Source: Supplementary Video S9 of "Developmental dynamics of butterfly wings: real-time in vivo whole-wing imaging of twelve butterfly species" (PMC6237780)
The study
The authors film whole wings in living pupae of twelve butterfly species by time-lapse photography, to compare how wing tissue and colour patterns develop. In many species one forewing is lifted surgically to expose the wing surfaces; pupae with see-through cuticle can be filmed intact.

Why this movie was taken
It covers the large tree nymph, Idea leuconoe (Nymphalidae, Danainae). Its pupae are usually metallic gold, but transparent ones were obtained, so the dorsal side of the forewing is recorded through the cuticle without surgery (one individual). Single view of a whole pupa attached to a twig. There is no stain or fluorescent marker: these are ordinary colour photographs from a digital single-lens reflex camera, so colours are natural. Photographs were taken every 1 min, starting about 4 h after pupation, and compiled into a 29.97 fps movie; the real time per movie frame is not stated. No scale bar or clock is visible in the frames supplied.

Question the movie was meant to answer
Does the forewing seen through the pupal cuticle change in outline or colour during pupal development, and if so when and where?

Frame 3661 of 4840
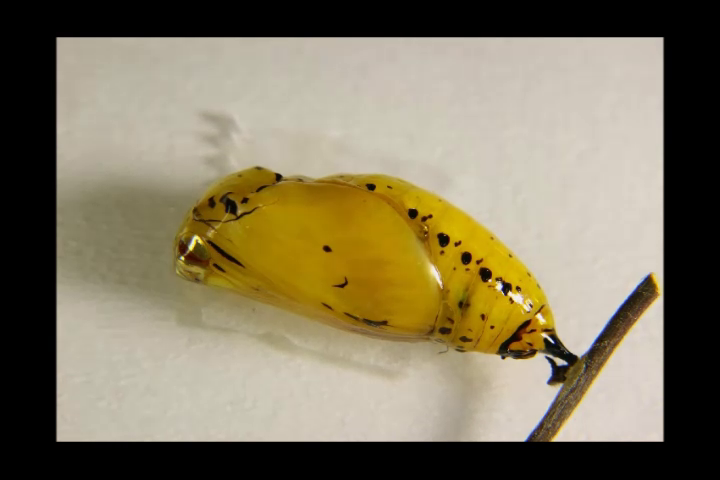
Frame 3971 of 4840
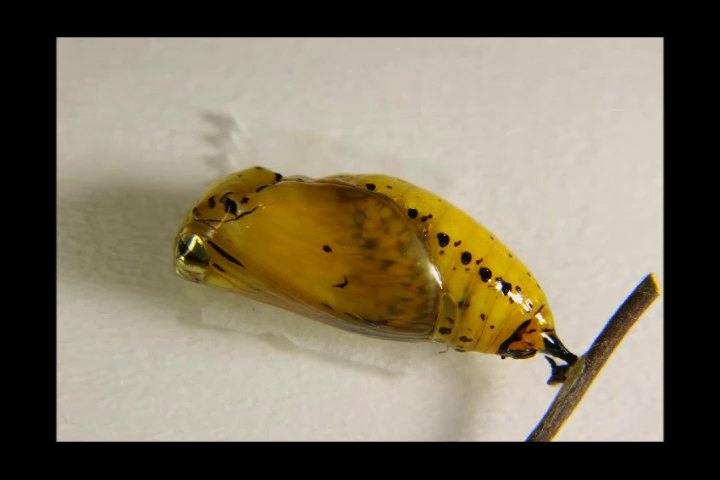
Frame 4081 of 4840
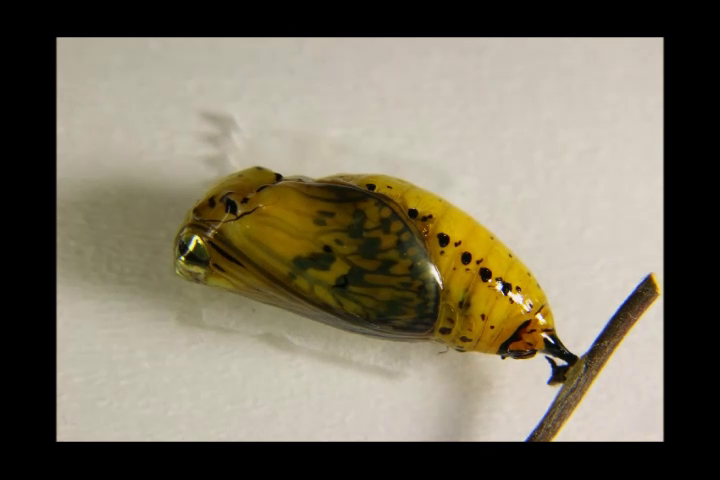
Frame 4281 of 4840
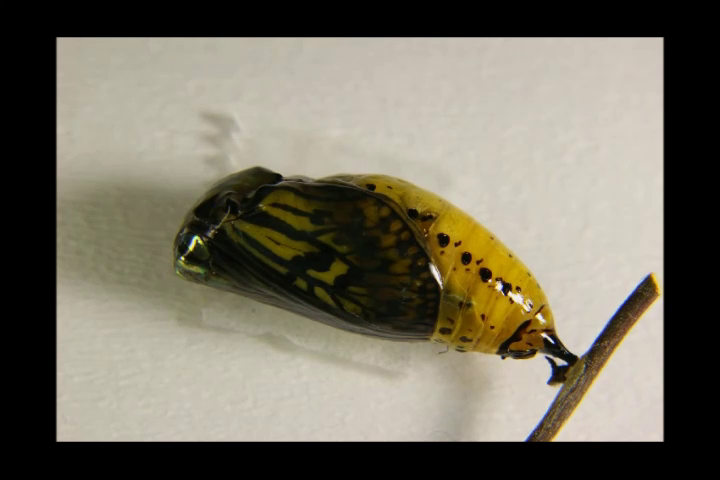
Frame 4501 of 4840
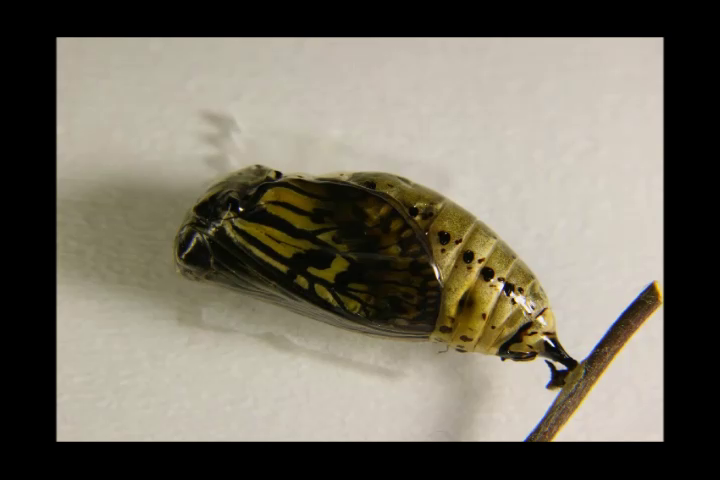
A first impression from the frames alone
A clear, sharply outlined lobe appears behind the wing apex and spreads over the abdomen with a wavy edge. A small curved outline is seen by about 3589, becomes a translucent rounded panel at 3727-3865, and by 4141-4281 is a larger greenish-clear area with a wavy border, while the cuticular spots over it stay put. The notes do not mention it. It may be moulting fluid pooling, or the shell separating locally from the adult abdomen, starting beside the wing and advancing backward. It would then be a visible front of apolysis or cuticle digestion well before the shell's general change at 4417-4501.

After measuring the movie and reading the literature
Bubble-like pocket spreads beneath the chrysalis shell
In one see-through chrysalis filmed, a bright-rimmed pocket appears beside the wing tip about two and a half days before the adult starts to emerge, shifts back and forth, is joined by a second pocket and then leads into a line sweeping over the abdomen; air replacing fluid under the shell is the likeliest but untested cause.

First, the limits. The full sequence is seen in one pupa, and in 0 of 5 other movies opened. Depth, and air against fluid, were not tested and cannot be from these photographs.

The outline itself is real. In this see-through pupa of the large tree nymph, a bright-rimmed patch appears under the first exposed abdominal segment, against the wing apex, between frames 3439 and 3448. The first reader saw it from about 3589. 270 pixels brighten by about 11 levels; an equal interval before onset gives 8 such pixels. Only the outline is abrupt: the patch was already darkening, and the rim was creeping up slightly beforehand. Shell spots stay put and background light is steady.

It does not advance steadily. On one measured line its dorsal edge moves from 17 to 31 px by frame 3988, falls back to 22 px by 4078-4096, jitters, then runs forward after 4200. The retreat falls at about the time a second rounded pocket opens in the next segment, near 4050-4078. The two abut at 4213, fuse, and a crooked line crosses the abdomen at about 4285-4375 as the shell greys. So the "wavy front" is a merger of pockets that leads into the general greying. A frame is roughly 3.4-3.5 minutes by matching Fig. 7a, so onset is about 60 hours before the emergence movements (inference).

Bright segmental rings occur in the other Idea pupa too (S10, frames 3921-3945). But there background also changed somewhat, paling had begun earlier, the rings then stayed still, and the wounded pupa did not emerge. It is support, not a repeat. Three other danaid movies showed nothing similar close up, weak evidence given less clear abdomens; S7 was seen only whole.

Rounded, reversible, fusing edges suggest an interface between shell and adult, perhaps air replacing moulting fluid (inferred). They argue against apolysis or cuticle digestion. Against air, the inside darkens and the blue signal is inconsistent between boxes.

No mention was found in the source text searched, in Fig. 7 or in the supplement. CT of living chrysalises already describes a ventral air gap at the thorax/abdomen boundary that later joins dorsal air spaces (PMC3673169). What remains new is timing in one animal: abrupt outline, retreat and fusion across segments. OCT or micro-CT of an intact pupa just after the outline appears would decide.

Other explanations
1. Clear fluid pool, or adult body pressing on the shell with yellow fluid squeezed aside (0.25, included in the 0.8). For: the patch darkens as the adult pigments, as a window would. Against: nothing specific.
2. Internal tissue boundary: fat body, blood space or gut air behind the adult body wall (0.12). For: the yellow may be internal; depth was not measured. Against: pockets abut at segment folds and the outline is sharp.
3. Apolysis or cuticle-digestion front (0.05). For: starts beside the wing and moves backward. Against: the edge retreats by about 9 px on line B; rounded pockets fuse; the source paper suggests wing apolysis early, during size reduction.
4. Reflection or lighting artefact (0.02). For: a flickering streak near the green spot is of this kind (frames 3646, 3799). Against: the outline persists for hundreds of frames under steady background.
5. Hindwing or forewing edge (0.01). Against: rounded outline that retreats, splits by segment and crosses the abdomen. Not tested by overlay on a hindwing.

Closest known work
PMC3673169 (opened; nearest): CT of living chrysalises. Same: ventral air gap at thorax/abdomen boundary, growth, later dorsal air spaces that merge around the pharate adult. Left as new: visible-light timing in one Idea pupa, with abrupt outline, retreat and fusion of pockets across segments; the CT was scanned days apart in another species.
PMC8950211 (opened): diamondback moth; metallic reflection and inflated intersegmental membrane about 1 h before eclosion, ascribed to full absorption of moulting fluid. Similar end state; no advancing outline in the passages read.
PMC4900654 (opened): Manduca MRI; cites Cornell and Pan 1983 on disappearance of moulting fluid (that paper not opened).
PMC6237780 (opened): source, no mention found.
PMC9687432 and PMC2942807: seen only as search results.

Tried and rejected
Blue signal as proof of gas: about 2 to 6-7 at onset in one box but 1.7 to 2.3 in another, so not used. Counting darkened pixels failed (543 after onset versus 654 in control). Edge tracking after 4276 unreliable. Possible arcs behind the wing in Ideopsis S11 did not hold up enlarged. Eight searches gave no report of such an outline filmed through a shell; my earlier draft miscounted them as seven. Not done, with the last call kept for handing in: close-up of S7, pocket areas, hindwing overlay.

